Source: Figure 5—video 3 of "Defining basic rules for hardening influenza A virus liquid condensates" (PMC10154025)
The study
The authors change temperature, the concentration of components, or the interactions between viral ribonucleoproteins (vRNPs) in infected cells, and test what this does to the material properties of cytosolic viral inclusions.

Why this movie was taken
It belongs to a set comparing inclusions in cells with endogenous or overexpressed Rab11a, a host protein found in inclusions. Human A549 lung cells stably overexpressing GFP-Rab11a (green) were infected with influenza A virus PR8 and transfected with mCherry-NP (red; viral nucleoprotein, a proxy for vRNPs), then imaged live about 16 h after infection (12–16 h in the figure legend). Colours are inferred from the constructs; yellow is overlap of green and red. One merged panel; the red box is the authors' highlight. Scale bar 10 µm. The printed clock, read as h:min:s, runs from 11 to 22 s in the frames supplied. The stated rate is 1 s per frame, but the file holds more distinct images than that implies, so frame spacing is uncertain. A sister video of the same cell type differs only in the event it highlights, so the match of file to caption is not certain.

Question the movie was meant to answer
How do the inclusions, especially those in the box, behave and interact over time when Rab11a is overexpressed?

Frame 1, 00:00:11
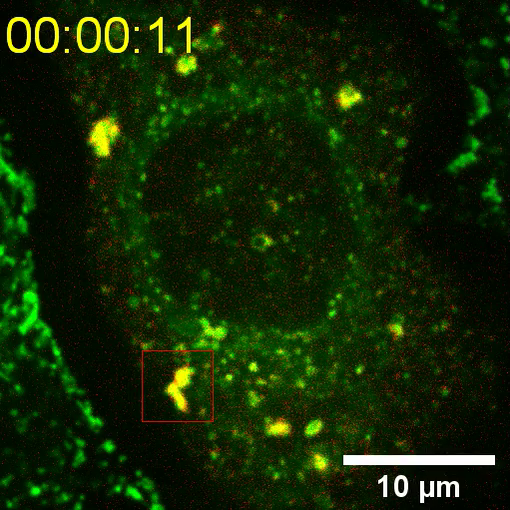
Influenza A copies its genome in the nucleus and exports it as vRNPs, RNA segments coated with NP and carrying the polymerase. In the cytosol, other work shows vRNPs binding active Rab11a through the polymerase subunit PB2. This diverts Rab11a from its usual job on recycling endosomes and gathers vRNPs and membranes into inclusions with liquid-like behaviour, proposed sites where the eight segments meet before packaging. The movie tests how these inclusions behave when Rab11a, one of their components, is in excess: liquid bodies should fuse and round up, while stiffer or membrane-tethered ones may touch yet keep their shapes.

The central cell already holds mature inclusions, with GFP-Rab11a and mCherry-NP concentrated together in several bodies about 1–2.5 µm across around the nucleus. The nucleus contains little NP, which fits a late stage when much vRNP has been exported. Many small Rab11a puncta, some with NP, remain dispersed and could supply material. The boxed inclusion is bent and about 3 µm long, a rounder lobe joined to a narrow one; it could be a fusion, a fission or a stable contact. Neighbouring cells carry Rab11a in puncta and elongated structures without evident NP, so they probably lack mCherry-NP; their infection status is unknown.

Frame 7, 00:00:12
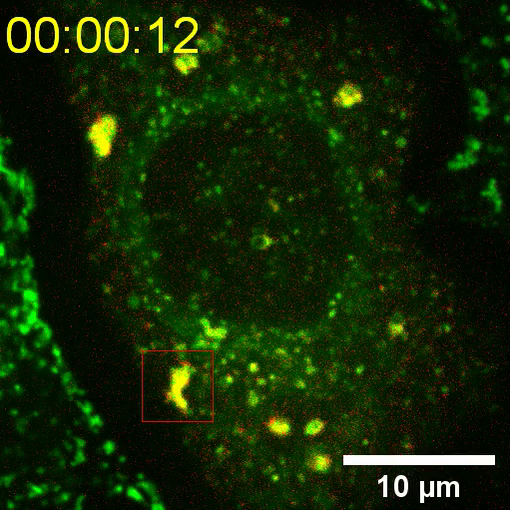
The boxed inclusion is pliable. Within about a second its sharp elbow opens out and the notch between its two lobes partly fills, so GFP-Rab11a and mCherry-NP now form one more continuous, gently curved body. This weakens the idea of an ongoing fission and favours two lobes merging, or one flexible body unbending. It has not rounded up: its ends are still about 3 µm apart, so surface tension has not visibly pulled it toward a sphere. Pulling by motors or tethered membranes, or a slight tilt out of the focal plane, could also explain the change.

Other large inclusions reshape without travelling far. The one beside the nucleus on the same flank looks more compact, its side lobe less distinct, and a few others look rounder. These bodies are probably deformable clusters of vRNPs and membrane rather than rigid aggregates. Thin NP-rich fringes at their edges may come from motion between channel exposures, so they do not show that NP and Rab11a separate.

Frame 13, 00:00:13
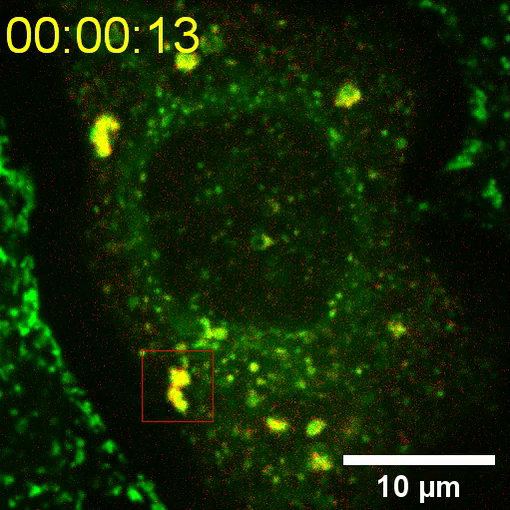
The boxed inclusion has narrowed in the middle. A rounded lobe about 1.3 µm across and a curved lower lobe now meet at a thin neck, where GFP-Rab11a and mCherry-NP are dimmer but still present. One second earlier they formed a continuous band, so my earlier preference for merging no longer holds. The inclusion could be starting to divide, or its two lobes may be loosely joined and flexing against each other. A simple liquid droplet should thicken such a neck under surface tension, so its thinning suggests an opposing pull, probably from motors or membranes, though a small focal shift could also thin it.

The large inclusion beside the nucleus on the same flank has also reversed its compaction, bending into a hook with a lobe toward the nucleus. Both bodies stay in place with NP and Rab11a together, so they seem to be pliable, anchored clusters whose shapes fluctuate within a second rather than relaxing steadily into spheres.

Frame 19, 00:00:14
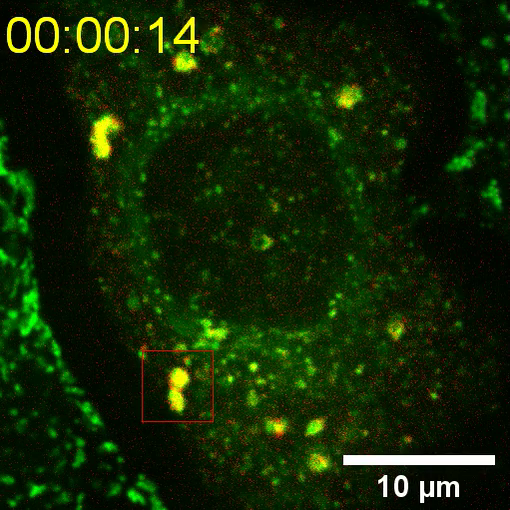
The two lobes of the boxed inclusion now behave like separate bodies in contact. The upper lobe has become almost circular, about 1.3 µm across, while the lower one has straightened from its curve into a short, compact oval lined up beneath it. Each lobe seems able to round up on its own, as a liquid-like body would. The narrow waist persists, however, with some Rab11a and NP signal still bridging it, and the pair remains about 3 µm long. The lobes have neither separated nor coalesced, so this could be a stalled fusion, a slow fission or docking. Membrane at the interface could be keeping the two vRNP pools apart, but this movie cannot resolve it.

The large inclusion beside the nucleus keeps its hook. That tempers my earlier picture of shapes fluctuating within a second: some bent forms last at least that long, perhaps because membranes or cytoskeletal attachments hold them.

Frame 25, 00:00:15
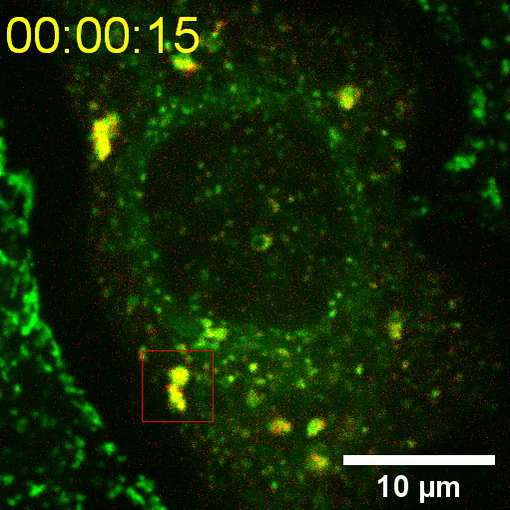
The boxed pair stays joined while its lobes change shape, which favours persistent, flexible docking over progressive fusion or fission. The lower lobe, a compact oval a second ago, has lengthened into a slanted, bent body whose far end swings toward the cell interior. The upper lobe is slightly smaller and less circular, so its rounding has not held. The waist remains, with Rab11a and NP still bridging it, and the pair is still about 3 µm long.

The hooked inclusion beside the nucleus has partly filled its notch and become a straighter column with a short side lobe, so its bend was not locked in place. Beyond the opposite end of the nucleus, a rounded inclusion has flattened into a slanted oval. The small Rab11a ring over the nucleus and nearby puncta barely change, which argues against whole-cell focal drift. Local forces, probably from motors or tethered membranes, seem to deform each inclusion faster than surface tension rounds it, though individual bodies could still be tilting.

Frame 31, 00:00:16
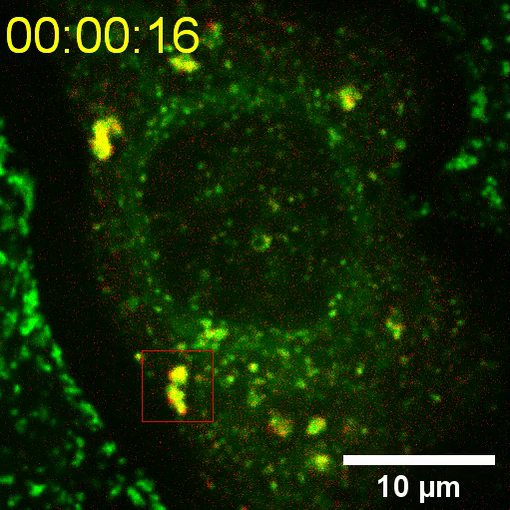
The boxed pair is being drawn out while its neck weakens. The pair has lengthened from about 2.9 to 3.2 µm, and the lower lobe has stretched into a tapered, slanted body. The mCherry-NP bridging the waist has fallen by about a third within this second, after slipping gradually since 12 s; GFP-Rab11a there has dimmed too, undoing its partial recovery a second ago. A vRNP bridge that has only weakened makes slow fission at least as likely as the flexible docking I favoured. A relaxed liquid pair should thicken its neck, whereas one held under tension can stretch and pinch. So something, probably motors or tethered membrane, seems to be pulling, although a small tilt could also dim the bridge.

The large inclusion beside the nucleus has re-formed its hook, with the side lobe curling toward the nucleus. The return of nearly the same shape suggests that this lobe is a lasting part, hinged to the main body or moving in and out of focus, rather than a random bulge. An internal membrane scaffold could give such shape memory. Smaller inclusions also reshape, and no large ones fuse.

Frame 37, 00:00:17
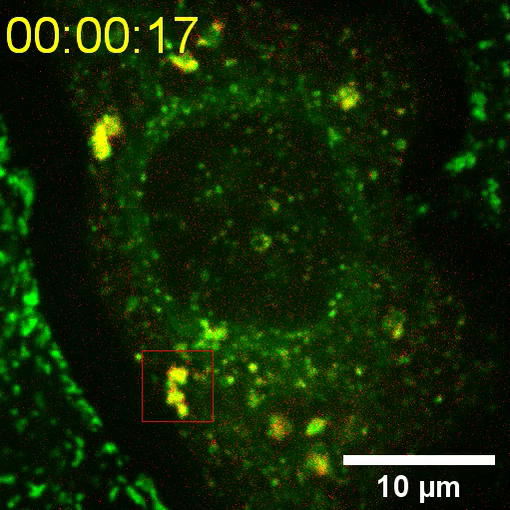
The boxed inclusion now looks like a flexible chain of at least three lobes, so my two-body description was too simple. The tapered lower lobe has developed a constriction of its own, setting off a small tip about 0.8 µm across. The waist above it has not refilled: it has been drawn into a strand about 0.5 µm wide along the side facing the cell edge, with a notch on the other side. GFP-Rab11a in the strand is dimmer than a second ago, while mCherry-NP has recovered only slightly. The chain has stretched further, to about 3.4 µm. Lengthening together with a narrowing strand points to an inclusion under tension and strengthens fission over docking. Several vRNP-membrane clusters may be tethered together, which would explain why a second neck forms, though tilt could hide or reveal a lobe.

The hooked inclusion's side lobe has thickened and partly closed its notch again, which supports a persistent, movable part. On the opposite side of the nucleus, a small inclusion now shows a faint Rab11a outline with an NP-containing spot at one edge, perhaps a membrane compartment carrying vRNPs.

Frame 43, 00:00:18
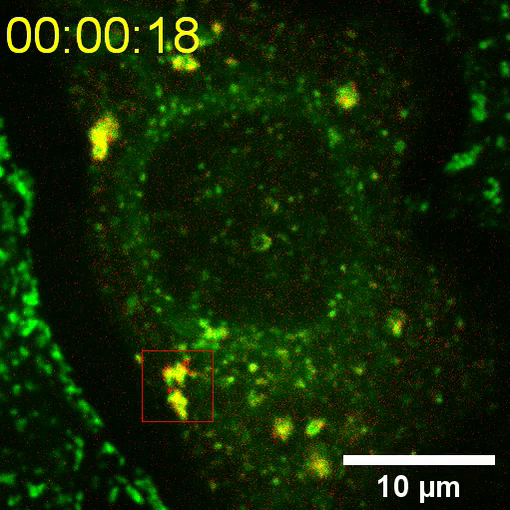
The boxed chain has come apart at the strand. Between the upper lobe and the lower body, GFP-Rab11a and mCherry-NP above background have each dropped by about two thirds in one second, leaving a gap of 0.2–0.4 µm with only a dim trace of both. This ends a progression in which the inclusion lengthened and its waist narrowed over the two preceding seconds, as expected for a body pulled until it parts. The boxed Rab11a and NP signals have not fallen overall, so the gap is unlikely to mean that a large part simply left the focal plane. A true split would still require the gap to last. Meanwhile the constriction below has filled, so the middle lobe and small tip form one tapered body about 2 µm long: the same inclusion can lose one neck and heal another.

The upper lobe has spread into an irregular shape with NP-rich projections toward the nucleus and cell interior. These suggest it is being pulled, probably by motors or attached membranes, although motion between channel exposures could exaggerate the NP fringe.

The hooked inclusion's notch has largely closed. The small inclusion across the nucleus has condensed around its NP spot and lost its clear Rab11a outline, weakening my idea of a stable membrane compartment.

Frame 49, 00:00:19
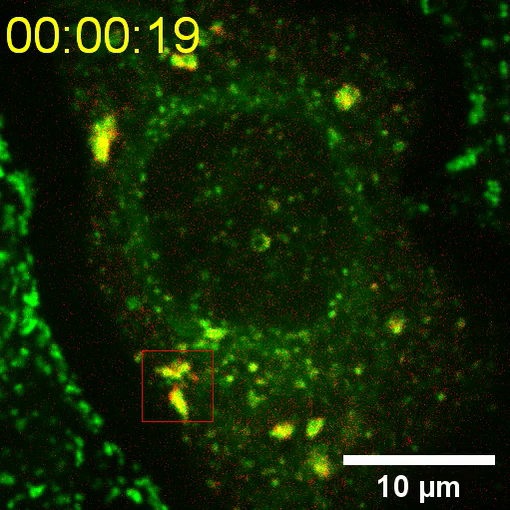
The boxed inclusion is closer to a true split, because the gap has lasted another second and widened slightly. The upper lobe has flattened into a ragged bar more than 2 µm long, lying crosswise to the lower body. The lower body has become a smooth spindle of similar length, with an NP-rich tip pointing at the gap. A dim wisp of GFP-Rab11a and some mCherry-NP still lie between them, so a thin tether may remain. The upper lobe was more rounded two seconds ago, so its new stretch suggests active local pulling. In other work, breaking down microtubules greatly reduced fusion and fission of these inclusions while disrupting actin did not (PMC6456594), and division has been seen along the endoplasmic reticulum (PMC10695400); either could supply the pull here, but neither is labelled. One second is short for rounding, so the elongated shapes do not argue against a liquid body. A small NP-rich spot beside the upper lobe could be a shed fragment or displacement between channel exposures.

The formerly hooked inclusion has lost its notch and extended into a column about 3 µm long. At the boxed end of the nucleus, one of two close inclusions has flattened into an oval, while its neighbour keeps its shape and stays separate.

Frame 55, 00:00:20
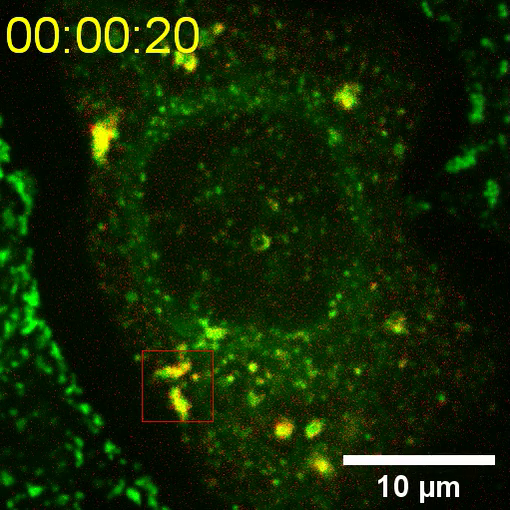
The boxed inclusion remains split for a further second, and the gap has widened to about 0.5 µm, which strengthens fission over the shifting-chain picture. GFP-Rab11a and mCherry-NP in the gap have dimmed again but are not fully gone, so a thin or out-of-focus tether is still possible. Neither piece is rounding up yet: the upper one has narrowed from a ragged bar into a slanted rod about 2.4 µm long, while the lower spindle has become bent and knobbly. Sustained pulling or an internal membrane framework probably keeps them elongated. The small spot beside the upper piece is now a compact dot carrying both NP and Rab11a, so it is a real particle rather than a channel offset. Faint signal lay at nearly the same place at 16–17 s, before the split, so it may be a small vRNP-Rab11a cluster that was already nearby rather than debris of the fission.

At the boxed end of the nucleus, the oval inclusion has become rounder, about 1.3 µm across, without fusing with its close neighbour, so some inclusions can change toward a sphere within a second. The formerly hooked column has shortened and regained a nub facing the nucleus, again suggesting a persistent side lobe.

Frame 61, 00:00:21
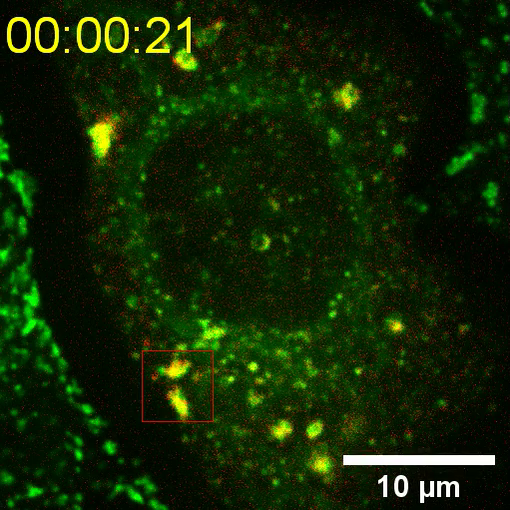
Fission of the boxed inclusion gains strong support: GFP-Rab11a and mCherry-NP between the pieces have now fallen to about the level of the surrounding cytosol, so no bridge is detectable in this plane. The gap remains about 0.5 µm, and the upper piece pulls in on itself, shortening from about 2.4 to 2.1 µm and thickening while NP and Rab11a stay together. This could be the relaxation of a liquid-like body once a pull eases, although tilt would also foreshorten it. The lower piece smooths into a straight spindle but stays about 2.2 µm long, so the two respond independently and neither has become a sphere.

The dot beside the upper piece has faded in place, while a faint NP spot with little Rab11a and a Rab11a-rich tip appear on the side facing the cell edge. They may be small vRNP clusters and vesicles moving through the focal plane; I cannot call them shed fragments.

The inclusion I cited as rounding is lobed again, so that change was transient. It and its close neighbour remain separate, whereas an irregular cluster on the opposite side of the nucleus from the hooked inclusion has condensed into a more compact spot.

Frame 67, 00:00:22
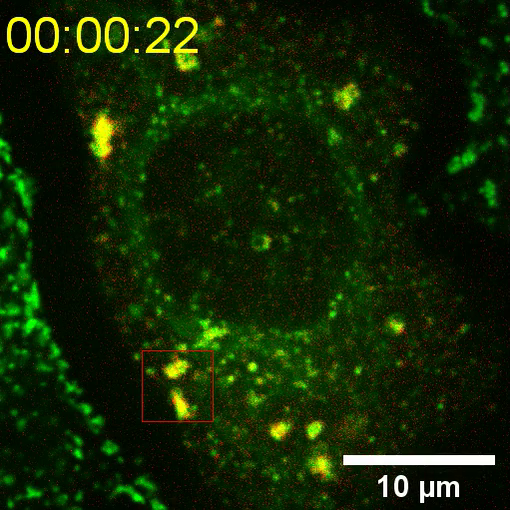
The boxed inclusion behaves as two independent bodies that are moving apart. The gap has lasted about four seconds and has widened to about 0.7 µm, with NP and Rab11a between the pieces still no brighter than the cytosol, so fission is the best reading. The upper piece contracts again, from about 2.1 to 1.8 µm, into a compact, lobed cluster, continuing a rounding trend that began after 20 s, as expected of a liquid-like body released from a pull. The Rab11a-rich tip on its cell-edge side has gone, and a small Rab11a punctum lies just beyond; the tip may have pinched off, or it may have retracted as another vesicle passed. The lower piece instead becomes a wedge, narrow toward the gap and broader at its far end, and stays about 2.2 µm long. One piece is relaxing while the other remains stretched, so local pulling or membrane inside the inclusion probably still acts on the lower one.

The formerly hooked inclusion has drawn in a waist on the side facing the cell edge, making two joined lobes. Its past reversals warn against calling this another division. The two close inclusions at the boxed end of the nucleus still do not fuse.

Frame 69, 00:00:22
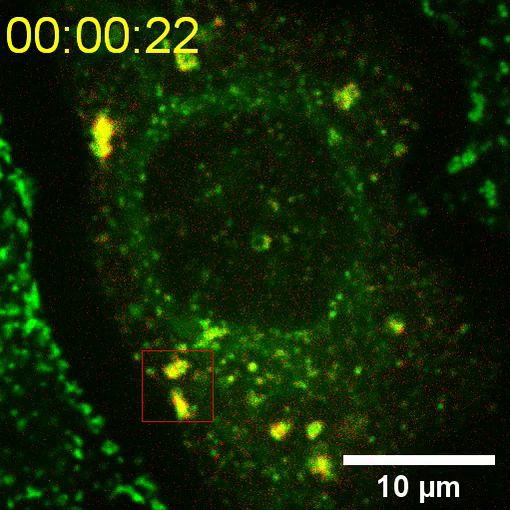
The inclusions show no change: both boxed pieces, the gap between them and even the small Rab11a puncta keep exactly the same form, and the clock still reads 22 s. This is the same image shown again rather than an arrest of the system. It adds nothing to the four seconds for which the gap has been followed, and does not show that the pieces have stiffened or stopped moving.

The evidence therefore stands where it was. With Rab11a overexpressed, the boxed inclusion flexed, stretched, lost its bridge and came apart into two NP- and Rab11a-containing bodies of similar size. The upper one has been rounding for two seconds, while the lower one is still elongated. That fits a deformable, liquid-like inclusion pulled in two, probably with membranes inside it that slow or resist rounding. Four seconds is too short to see whether both pieces become spheres or rejoin.

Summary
Influenza vRNPs leave the nucleus and bind Rab11a, which in other work gathers them with host membranes into liquid-like cytosolic inclusions that contain vesicles but have no enclosing membrane (PMC10695400). In this cell, where Rab11a is overexpressed, NP and Rab11a concentrate together in several bodies around an NP-poor nucleus. The boxed inclusion starts bent at 11 s, straightens at 12 s, and forms a neck at 13 s between two lobes that look like rounded bodies in contact at 14 s. From 15 to 17 s it stretches from about 2.9 to 3.4 µm while its waist weakens into a narrow strand. The strand parts at 18 s. Signal in the gap reaches the cytosolic level by 21 s, and the gap widens to about 0.7 µm by 22 s. The boxed Rab11a and NP signals stay roughly constant through the split, and the two pieces end with similar areas of about 1.6–1.7 µm², both carrying NP and Rab11a. The upper one spreads crosswise at 19 s, becomes a rod at 20 s and rounds up from about 2.4 to 1.8 µm by 22 s; the lower one stays about 2.2 µm long. Most other large inclusions deform nearly in place without fusing. Pulling by motors or attached membranes probably drives the stretching: in other work, breaking down microtubules greatly reduced fusion and fission of such inclusions (PMC6456594), and the endoplasmic reticulum can support their division (PMC10695400). Neither was imaged here.

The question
The movie answers the question partly. With Rab11a overexpressed, the boxed inclusion is highly deformable: it flexes (11–14 s), stretches and thins (15–17 s), then most likely divides into two bodies that move apart (18–22 s), best seen by comparing 14, 17, 20 and 22 s. One piece relaxes after the split and the other does not yet, which fits a liquid-like body containing or attached to membranes. Their failure to become spheres within four seconds is weak evidence against liquidity: in a companion recording of the same cell type, two touching inclusions joined and took about six seconds to round up. That recording, and the neck that heals in this inclusion at 18 s, also show that later re-fusion is possible. Companion recordings with endogenous Rab11a show inclusions reshaping, joining and parting within seconds too, so excess Rab11a is not required for such behaviour; single cells cannot show whether it changes the rate. There is one image per second, so faster steps are missed, and one plane cannot exclude an out-of-focus tether.

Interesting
1. Two close inclusions at the boxed end of the nucleus differ at every second: one is relatively NP-rich and keeps changing shape, while its Rab11a-rich neighbour stays a smooth oval of about 1.4 by 1 µm. They may exchange material slowly, or composition or attachment may set how easily each deforms. I am fairly sure of both differences and unsure of their cause. Test with calibrated simultaneous two-channel imaging, photobleaching of each component, and shape fluctuations across many inclusions.

2. The inclusion on the boxed flank repeatedly forms and closes a hook (13–20 s), so a membrane or cytoskeletal scaffold may hold a lasting hinge. I am moderately sure of the reversals, though tilt could contribute. Test with fast volumetric imaging, nocodazole, and correlative electron tomography.

3. A Rab11a ring about 1.3 µm wide, with an NP-bearing cap that stays on the same side, persists over the nucleus while inclusions deform. It could be an enlarged recycling compartment carrying vRNPs, perhaps promoted by overexpression. I am sure it persists but unsure what it is. Test with z-stacks, a membrane dye, vRNA FISH, and comparison with uninfected and endogenous-Rab11a cells.

